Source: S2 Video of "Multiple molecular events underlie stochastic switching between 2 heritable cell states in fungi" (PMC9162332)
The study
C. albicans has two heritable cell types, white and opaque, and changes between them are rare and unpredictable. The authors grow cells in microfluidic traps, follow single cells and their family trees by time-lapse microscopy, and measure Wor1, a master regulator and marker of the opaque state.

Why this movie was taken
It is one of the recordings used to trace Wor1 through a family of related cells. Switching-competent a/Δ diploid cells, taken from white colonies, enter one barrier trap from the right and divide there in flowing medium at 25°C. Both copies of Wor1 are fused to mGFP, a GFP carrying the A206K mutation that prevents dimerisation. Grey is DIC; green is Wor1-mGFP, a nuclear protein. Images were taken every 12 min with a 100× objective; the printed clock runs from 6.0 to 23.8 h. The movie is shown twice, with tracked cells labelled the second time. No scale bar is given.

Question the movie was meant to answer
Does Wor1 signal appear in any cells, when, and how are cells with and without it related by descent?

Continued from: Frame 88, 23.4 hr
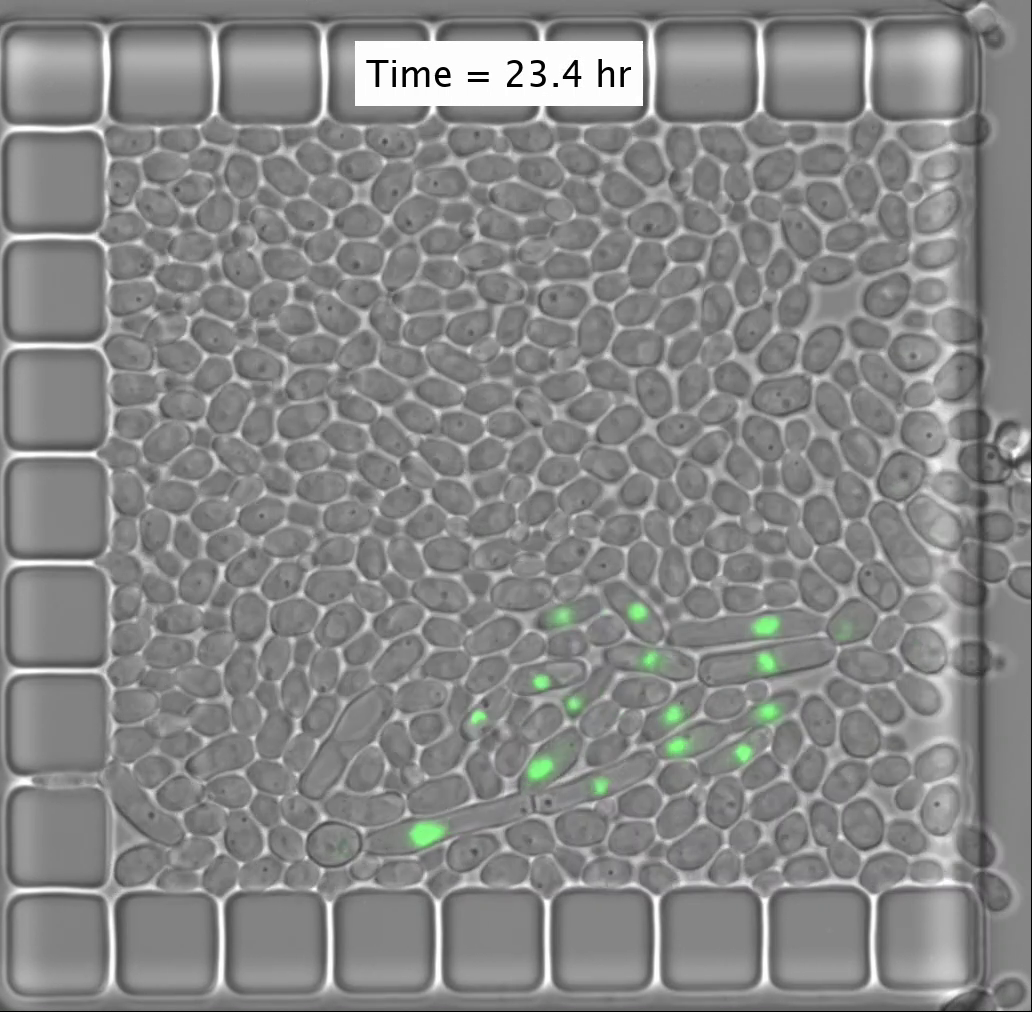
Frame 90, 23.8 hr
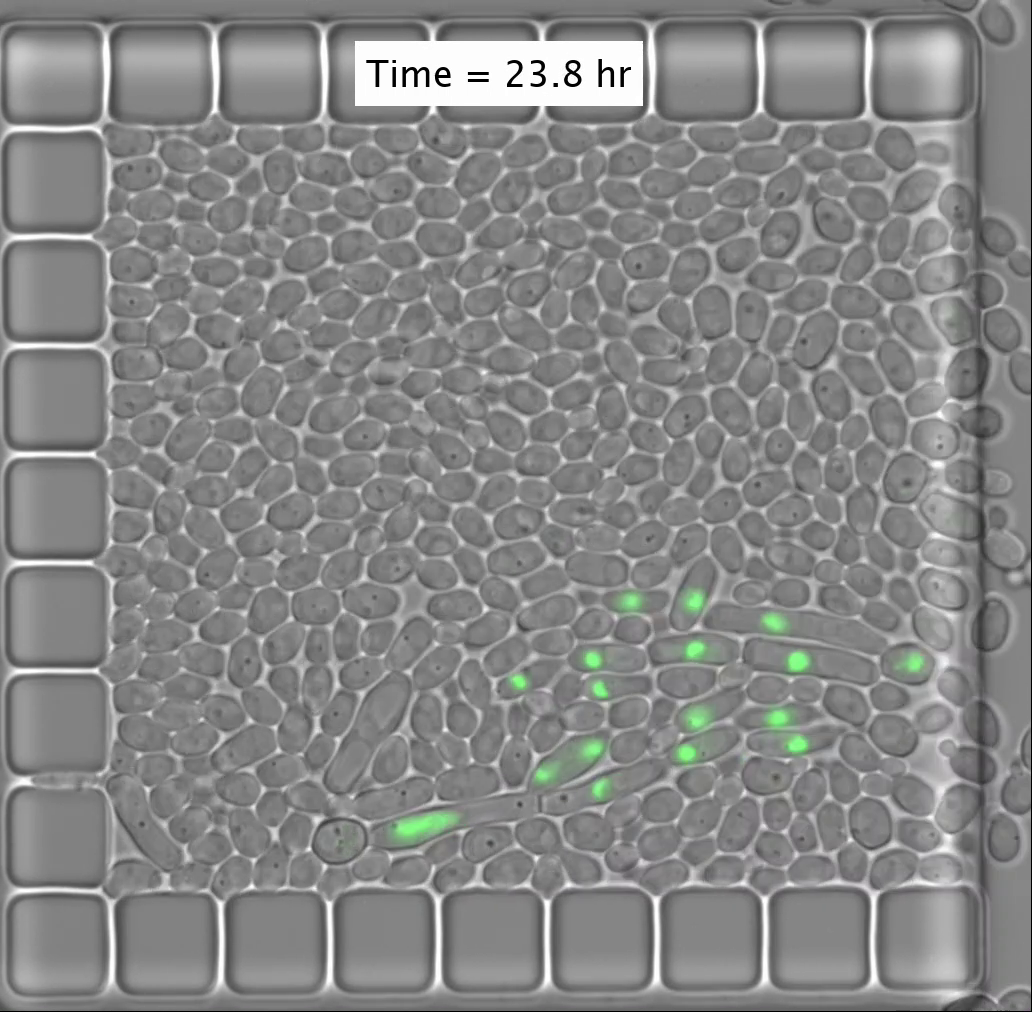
Wor1 passes through two more nuclear divisions, raising clear nuclei from fifteen to seventeen, and one returns a nucleus to a mother cell. By 23.6 h the upper of the two parallel long cells (2.4) holds two spots, one drawn out toward the rounder cell; by 23.8 h the rounder cell (2) has its own compact nucleus of nearly equal strength. The long cell is its bud, so the parent nucleus had most likely migrated wholly into that bud by 22.2 h, divided there, and sent one product back. The rounder cell's earlier faintness therefore probably reflected an absent nucleus, not unequal Wor1 inheritance. *C. albicans* hyphae also divide their nuclei away from the septal plane and then move one sister across it (PMC4767323), though there the division lies on the mother's side.

The older chain's lateral bud follows a similar path. Its nucleus, which had migrated in whole, splits by 23.6 h, and the products reach opposite ends, one at the mother's neck, possibly heading back. The older cell's basal nucleus is strongly stretched but unsplit, and it has not visibly divided since 20 h while its Wor1 kept rising. Every clear Wor1 nucleus belongs to cell 2 or its descendants through 2.1.1 and 2.3, plus its newest bud 2.4. Cell 2's daughters 2.1 and 2.2, the seven tracked buds of 2.2, and the tracked cells 0, 1 and 1.1 outside this branch stay dark, as do the other white-looking cells.

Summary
C. albicans* white cells keep the opaque regulator Wor1 very low. Other work shows that Wor1 activates its own gene, so a rare rise can become self-sustaining. From 6.0 h, eight white-looking cells budded about every 1.5 h, joined by some drifting cells, and filled the trap by about 16.8 h; growth then pushed cells out of the open side. In one branch in the closed corner, founded by cell 2 of the tracked tree, budding slowed from about 12.4 h and several members grew very long. Faint Wor1-mGFP appeared in its granddaughter 2.1.1 at about 18.0 h, dimmed at 18.8 h as its nuclei probably divided, and rose steadily from 19.0 h. Its daughter 2.3 was faint from 18.8 h and cell 2 itself by 19.8 h. Signal rose despite growth, so synthesis outpaced dilution, consistent with engaged feedback. Nuclear division and migration then carried Wor1 into buds: nine clear nuclei at 22.4 h became seventeen by 23.8 h. Surrounding cells kept budding without detectable Wor1. Whether the positive cells became stably opaque lies beyond this recording.

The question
Wor1 appears, and every clearly positive cell belongs to one family. Cell 2 emerged at about 9.3 h on cell 0, itself a bud of the founder pair. Signal arose separately in three of its members, granddaughter (2.1.1), then daughter (2.3), then cell 2, hours after the first two had emerged as buds, so visible Wor1 was not passed down to start them. Their later buds received it through the nucleus: 2.1.1.1 and 2.1.1.2 and their line, 2.3.1, 2.3.2 and 2.3.3 and their line, and 2.4. Close relatives stayed dark: cell 2.1, which is the daughter of one positive cell and the mother of another, and cell 2.2 with its seven tracked buds. Tracked cells outside the branch (0, 1, 1.1) stayed dark too. Activation therefore clusters within a family but does not include all of it. Many other cells were not tracked, and Wor1 below detection cannot be excluded.

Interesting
1. Three members of one family became positive within about two hours, while a sister, a linking cell and unrelated neighbours stayed dark. The pattern is clear. A hidden, heritable change in cell 2 that only some descendants complete is a guess, and the shared corner could contribute. Compare activation times across many pedigrees with those of shuffled neighbours in the same trap positions.

2. Slow budding preceded detectable Wor1. Cell 2 budded at 11.0, 12.4, 16.6 and 20.8 h, and 2.1.1 took about 4 h to make its first bud, against about 1.6 h earlier in the family. Slower division would dilute Wor1 less and might help it reach threshold. Cell 2.2 was also slow and long, but then made seven buds in about 6.5 h and stayed dark; cell 2.1 stopped budding yet stayed dark. The order is well supported, the link is not. Transiently delay division in white cells and score Wor1, with a faster-maturing reporter.

3. Some nuclei entered a bud whole, divided there, and in one case sent a product back to the mother, as between 2.4 and cell 2 by 23.8 h. The elongated cell 2.1.1 carried two nuclei, and its basal one kept gaining Wor1 without dividing. Elongation may uncouple nuclear position from the neck. I am fairly confident, though focus could mislead. Image z-stacks with a histone marker and a septin marker for the neck.

